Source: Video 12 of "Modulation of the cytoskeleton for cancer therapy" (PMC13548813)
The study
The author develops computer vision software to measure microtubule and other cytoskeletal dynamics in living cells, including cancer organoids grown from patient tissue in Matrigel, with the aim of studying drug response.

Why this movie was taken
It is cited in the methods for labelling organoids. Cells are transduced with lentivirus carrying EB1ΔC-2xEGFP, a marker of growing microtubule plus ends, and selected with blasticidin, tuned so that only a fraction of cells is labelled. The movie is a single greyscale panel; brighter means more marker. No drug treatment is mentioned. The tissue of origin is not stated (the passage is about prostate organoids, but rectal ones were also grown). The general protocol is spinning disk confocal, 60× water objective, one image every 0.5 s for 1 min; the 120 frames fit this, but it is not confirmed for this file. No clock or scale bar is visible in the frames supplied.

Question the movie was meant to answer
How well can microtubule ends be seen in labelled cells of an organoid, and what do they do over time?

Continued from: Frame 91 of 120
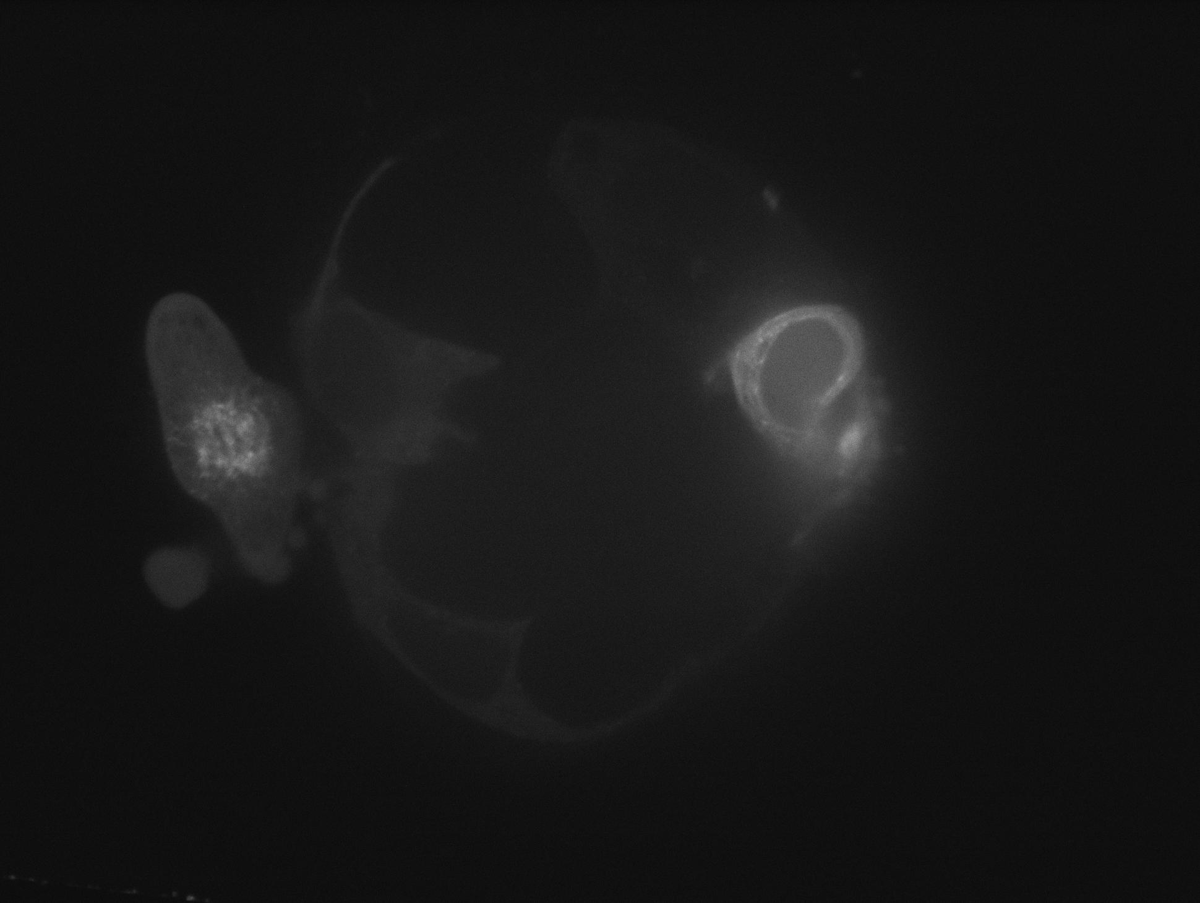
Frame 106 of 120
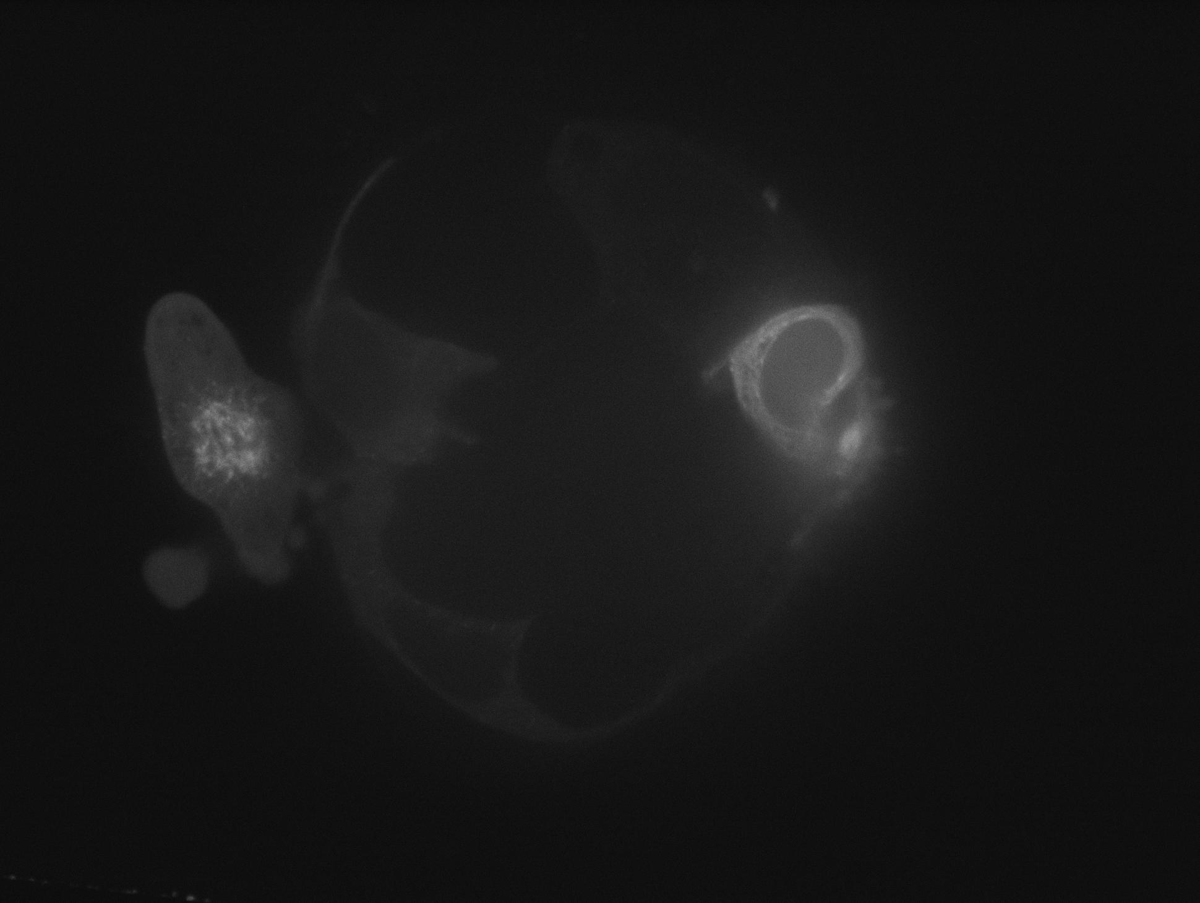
The bright cell's short process lights up again. After a faint spell, a streak appears partway along it in the second half of the interval and extends back toward the cell body, so that the process carries a thin marked line. A plus end growing inward is possible, but the shift is quick compared with the earlier outward streaks, so a microtubule swinging into the focal plane is at least as likely. The point on the band beside the smooth compartment stays in place and changes little.

In the elongated outer cell, the second bright spot on the organoid-facing side of the array is now the brightest, and the original focus no longer dominates. Strands in the oval shift gradually around narrow dark gaps, with a fine fringe still growing outward around much of the edge. The array has changed its internal layout without moving away or separating into poles. A tilting spindle would explain this, but a perinuclear cage remains possible.

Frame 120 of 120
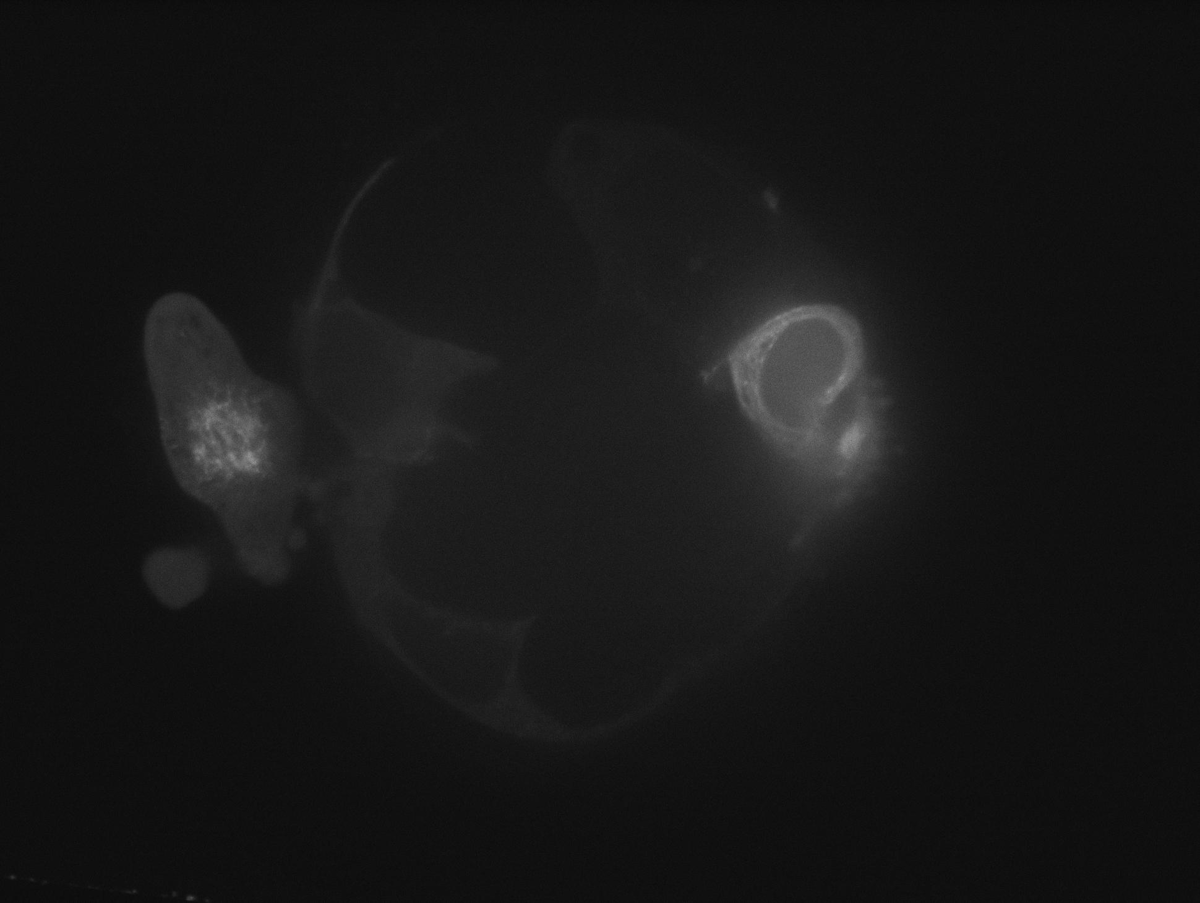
Growing ends keep leaving the elongated cell's array to the end, and the array ends in its original place but no longer with its original layout. Over probably about 7 s, its strands become finer and less aligned, several bright spots line its shorter-end margin instead of the single focus seen early on, and fine streaks still fan out from it. No poles have separated in what is probably one minute, which is far too short to rule out a metaphase spindle. A spindle that has tilted is my preferred reading, with a cage around a hidden nucleus still possible.

In the bright cell, marked streaks move toward the tip of the inward process, which looks slightly flared by the last frame, so plus ends probably arrived there again. Speckles shift between strands of the inward-facing bands while the bands keep their curve.

Cells with less marker thus show plus-end growth better: comets can be followed around the elongated cell's array and in the aster of the faint wall cell, whereas in the bright cell heavy marker on the bands, probably along microtubule sides, hides many of them.

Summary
In this cancer organoid, growing microtubule plus ends recruit EB1ΔC-2xEGFP, and the marker leaves when growth stops, so an array can keep its place while its ends are replaced. Timing assumes 0.5 s per frame. From the start, an elongated cell outside the organoid wall held a spindle-like oval of bowed bundles meeting at a bright focus toward its shorter end. The bundles changed gradually, staying recognisable over 7-8 s but not over the whole minute, while short comets left the oval almost only outward. Between about 37 and 45 s (frames 76 to 91) the focus faded as a spot beside it brightened, and the strands came to lean. No poles separated. A spindle, perhaps tilting, is the better reading, but a cage around a hidden nucleus is not excluded. A faint wall cell beside the bright cell kept a small aster throughout. The bright cell kept curved bands around a smooth compartment, with speckles moving along them and streaks repeatedly running out along its short process.

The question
Plus ends are seen well enough to follow in cells with moderate or low marker. Around the elongated cell's array, 78 of 102 straight comet tracks ran outward and 2 inward. Their median speed would carry a comet about an eighth of the array's width in 15 frames. Without a scale this is not a speed, but it would be about 10 µm per minute if the array is about 10 µm wide, a guess. EB1 comets in mitotic and interphase kidney cells include growth at 6-19 µm per minute (PMC13322201). The faint wall cell also shows usable comets, about 2.5 outward for each inward. In the bright cell, marker probably also coats microtubule sides and out-of-focus light adds haze, so only some comets stand out; those in the process are clearest (frames 28 to 41 and 77 to 89). The round body shows only diffuse marker. Comet lifetimes remain uncertain because ends also leave the focal plane.

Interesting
1. The elongated cell may be dividing without rounding up. Converging bundles, the outward-growing fringe and the absence of a visible nucleus support this with moderate confidence; the wall cell's single-point aster in the same movie looks quite different. A DNA dye, a centrosome marker, z-stacks and 30-60 minutes of imaging would separate spindle from cage.

2. The bright cell's process receives outward streaks at least three times, near frames 28 to 41, 77 to 89 and 105 to 119, and one streak shifts quickly toward the cell body near frames 98 to 105. Plus ends probably grow to the tip repeatedly, but inward growth or a swinging microtubule could explain the reverse shift. A tubulin label would decide, and a low dose of nocodazole should stop the streaks if they report growth.

3. The bright cell's bands curve around a smooth compartment throughout, and one bright point beside it stays in place from first frame to last, brightest near frame 56. The point is probably a bundle or crossing, not a comet. The compartment could be a nucleus, a vacuole or an engulfed neighbour; DNA, membrane and lysosome labels in three dimensions would test it.

